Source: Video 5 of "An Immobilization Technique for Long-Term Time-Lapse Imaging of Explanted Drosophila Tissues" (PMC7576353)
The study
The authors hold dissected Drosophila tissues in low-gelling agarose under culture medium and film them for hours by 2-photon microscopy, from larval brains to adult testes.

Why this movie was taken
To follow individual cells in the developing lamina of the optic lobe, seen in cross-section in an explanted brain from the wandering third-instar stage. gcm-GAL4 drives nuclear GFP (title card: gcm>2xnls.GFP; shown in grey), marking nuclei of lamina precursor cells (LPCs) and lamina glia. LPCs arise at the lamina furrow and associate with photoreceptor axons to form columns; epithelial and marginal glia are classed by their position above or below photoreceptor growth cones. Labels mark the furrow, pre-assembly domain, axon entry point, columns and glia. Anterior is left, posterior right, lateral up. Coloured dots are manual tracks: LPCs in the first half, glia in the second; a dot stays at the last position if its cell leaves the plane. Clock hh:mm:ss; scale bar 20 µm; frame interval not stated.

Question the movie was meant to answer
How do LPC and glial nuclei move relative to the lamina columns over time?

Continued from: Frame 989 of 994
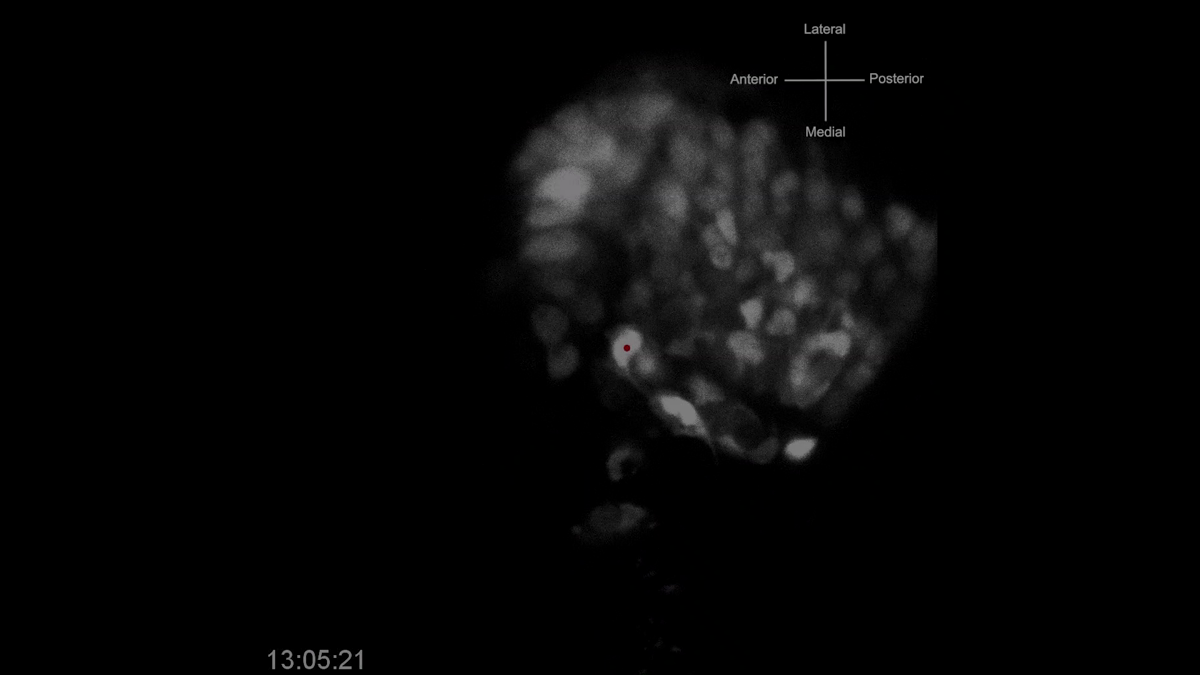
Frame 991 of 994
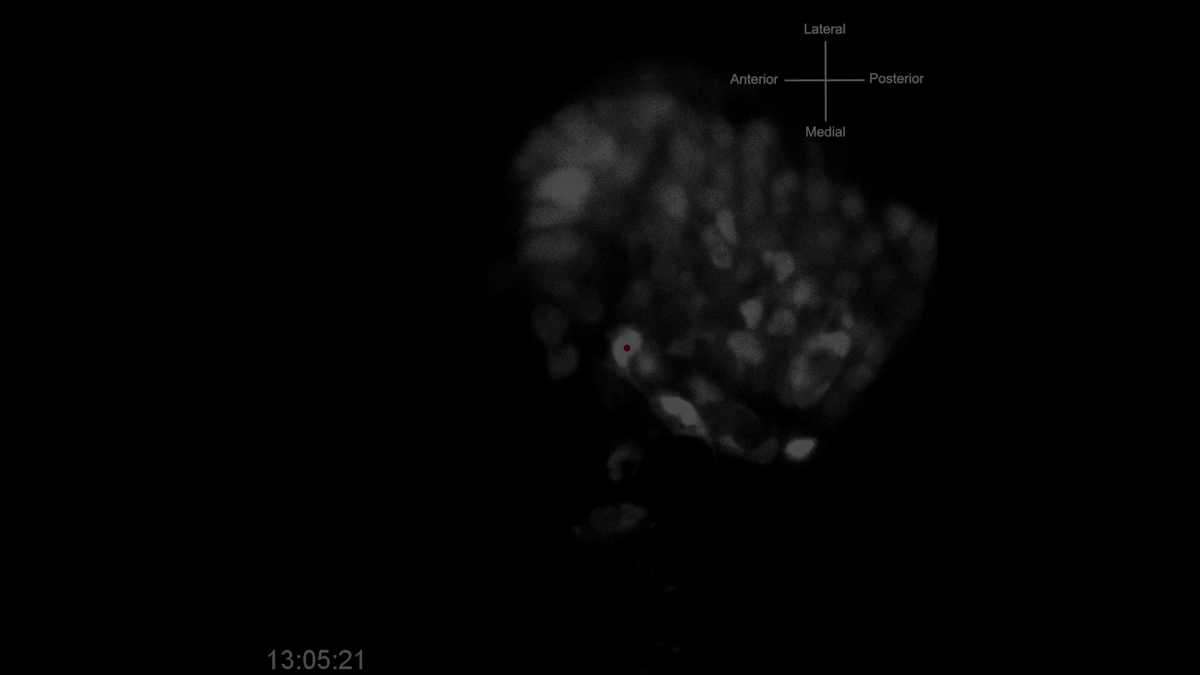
The lamina is unchanged: the clock stays at 13 h 05 min and every LPC and glial nucleus keeps its place, so the further dimming is the video fade and says nothing about gcm-driven GFP or cell survival.

The held image does show a faint GFP-positive strand running from the tracked glial nucleus beside the cleft, proximally and posteriorly, toward the bright elongated nucleus now in the marginal region. It could be the trailing process of the cell whose nucleus has moved up. It could equally be the leading process of the elongated cell, which came into view at that site only after the tracked nucleus had left and may be taking the same route. Without a membrane marker, its owner cannot be decided. The strand shows that the two levels are linked by a glial process at the anterior end, but the case for the switch rests on the nucleus's earlier movement.

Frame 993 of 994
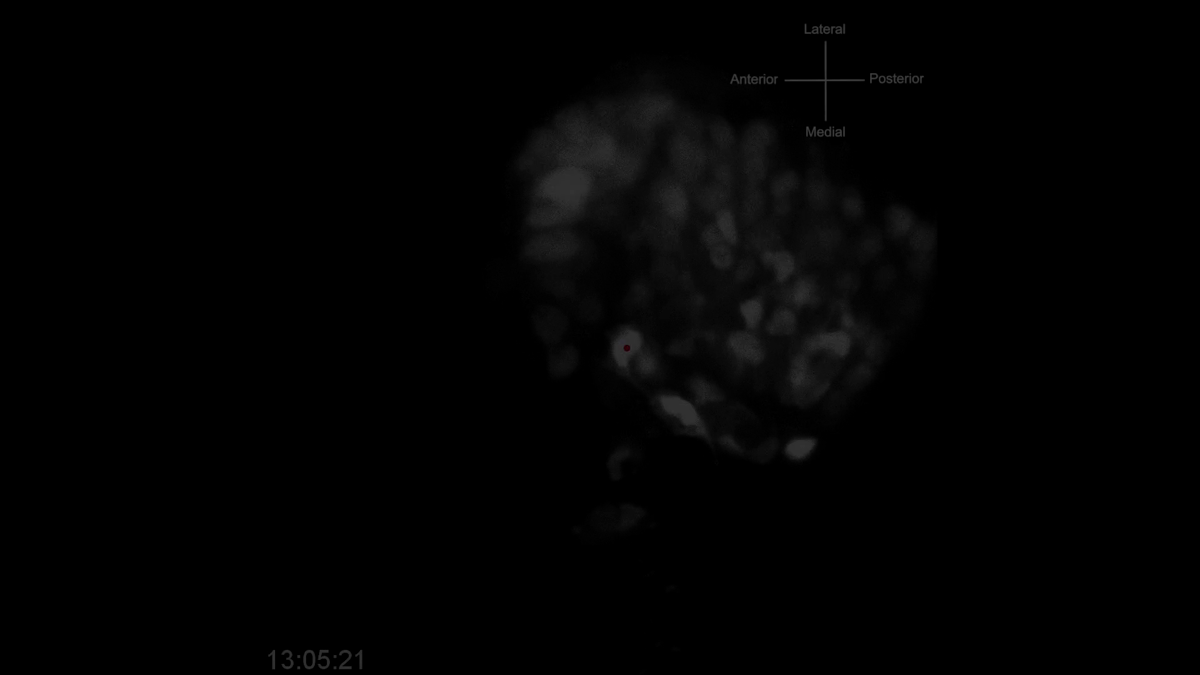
The lamina does not change: the clock stays at 13 h 05 min and every LPC and glial nucleus holds its place, so the further dimming is only the video fade.

The held image does show how far the late explant can be trusted. Most LPC and glial nuclei still have compact, smooth outlines, with no widespread fragmentation, which argues against general tissue death. However, the two dark-centred profiles at the posterior base of the columns and in the glial region below are much wider than neighbouring nuclei. They are therefore unlikely to be ordinary nuclei; GFP probably lies in thin cytoplasm or flattened nuclei around something unlabelled. Glia wrapping or engulfing other cells could produce this, as could swelling in stressed cells, and without membrane or death markers these cannot be separated. The last layer switch, seen after about 10 h, thus carries more risk of a culture effect than the earlier LPC entry and anterior glial migration.

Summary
The lamina builds columns as photoreceptor axons arrive near the furrow. From other work, axonal Hedgehog drives LPC divisions and adhesion [PMC9507128], while glia flank R1–R6 growth cones. At time zero, LPCs crowd anterior to side-by-side stacks of older column cells. By 2 h 16 min, tracked LPC nuclei have moved about 6–10 µm posteriorly, exceeding the tissue's 2–3 µm drift. By about 4 h 15 min, another has crossed the gap and settled at the anterior face of the youngest column. By 8 h, the two LPCs still followed have slowed, and the authors' outlines place five tracked LPCs in the youngest column and one in the third. Axon adhesion probably holds them.

In the glial sequence, one nucleus apparently crosses from the epithelial to the marginal layer between 34 and 45 min. Another gains on the tissue by 5 h 22 min, migrates about 4 µm anteriorly by 6 h 35 min and settles by 7 h 04 min. A third moves from the marginal to the epithelial level between 9 h 42 min and about 12 h, about 7 µm anteriorly and 7 µm distally, ending beside the cleft. Such movements could supply glia to new columns.

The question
The movie answers it partly. LPC nuclei move posteriorly into columns and those still followed slow down (frames 201–587); the stillness of the other four dots is not arrest, because they stay at last observed positions, one from about 4 h 10 min. Two glial nuclei clearly move towards the furrow, against tissue drift (frames 839–893 and 905–939). The marginal-to-epithelial move is fairly secure, because two nuclei end side by side where there was one and the starting site empties (frames 905–943). The opposite crossing is less so, because another nucleus or patch occupied its destination (frames 717–747). The claim that several columns form simultaneously is only weakly supported: five of six tracked LPCs end in one outlined column, and lost cells make even that tally uncertain. Axons and membranes are unlabelled, the plane shifts, and few cells are tracked, so contacts and frequencies remain unknown.

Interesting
First, an LPC joins the youngest column at a level between two earlier-tracked LPCs (frames 441–483), so columns may not fill strictly from one end. Confidence is low to moderate, since it stays about 2 µm anterior to both and one neighbour was lost from the plane. Sparse multicolour membrane labelling with an axon marker, imaged in 3D, would test this.

Second, nuclei elongate before or during passage, and GFP-positive processes sometimes point along the route (frames 441, 721, 839, 915). Cells may anchor a process, then pull the nucleus through a tight gap. Elongation is clear; the mechanism is a guess. Live F-actin, myosin and microtubule reporters could test it, as could glia-specific disruption of myosin or the nuclear LINC complex.

Third, dark-centred profiles appear among glia and columns from about 9 h 30 min (frames 901–993), one with a bright nucleus flattened against its rim. They could be glia wrapping or engulfing cells, perhaps the surplus LPCs that normally die by apoptosis [PMC9507125], or stressed, swollen cells. Their presence is clear, their cause unknown. Glial membrane, Draper, lysosome and caspase markers, compared with freshly fixed, stage-matched brains, could separate these.

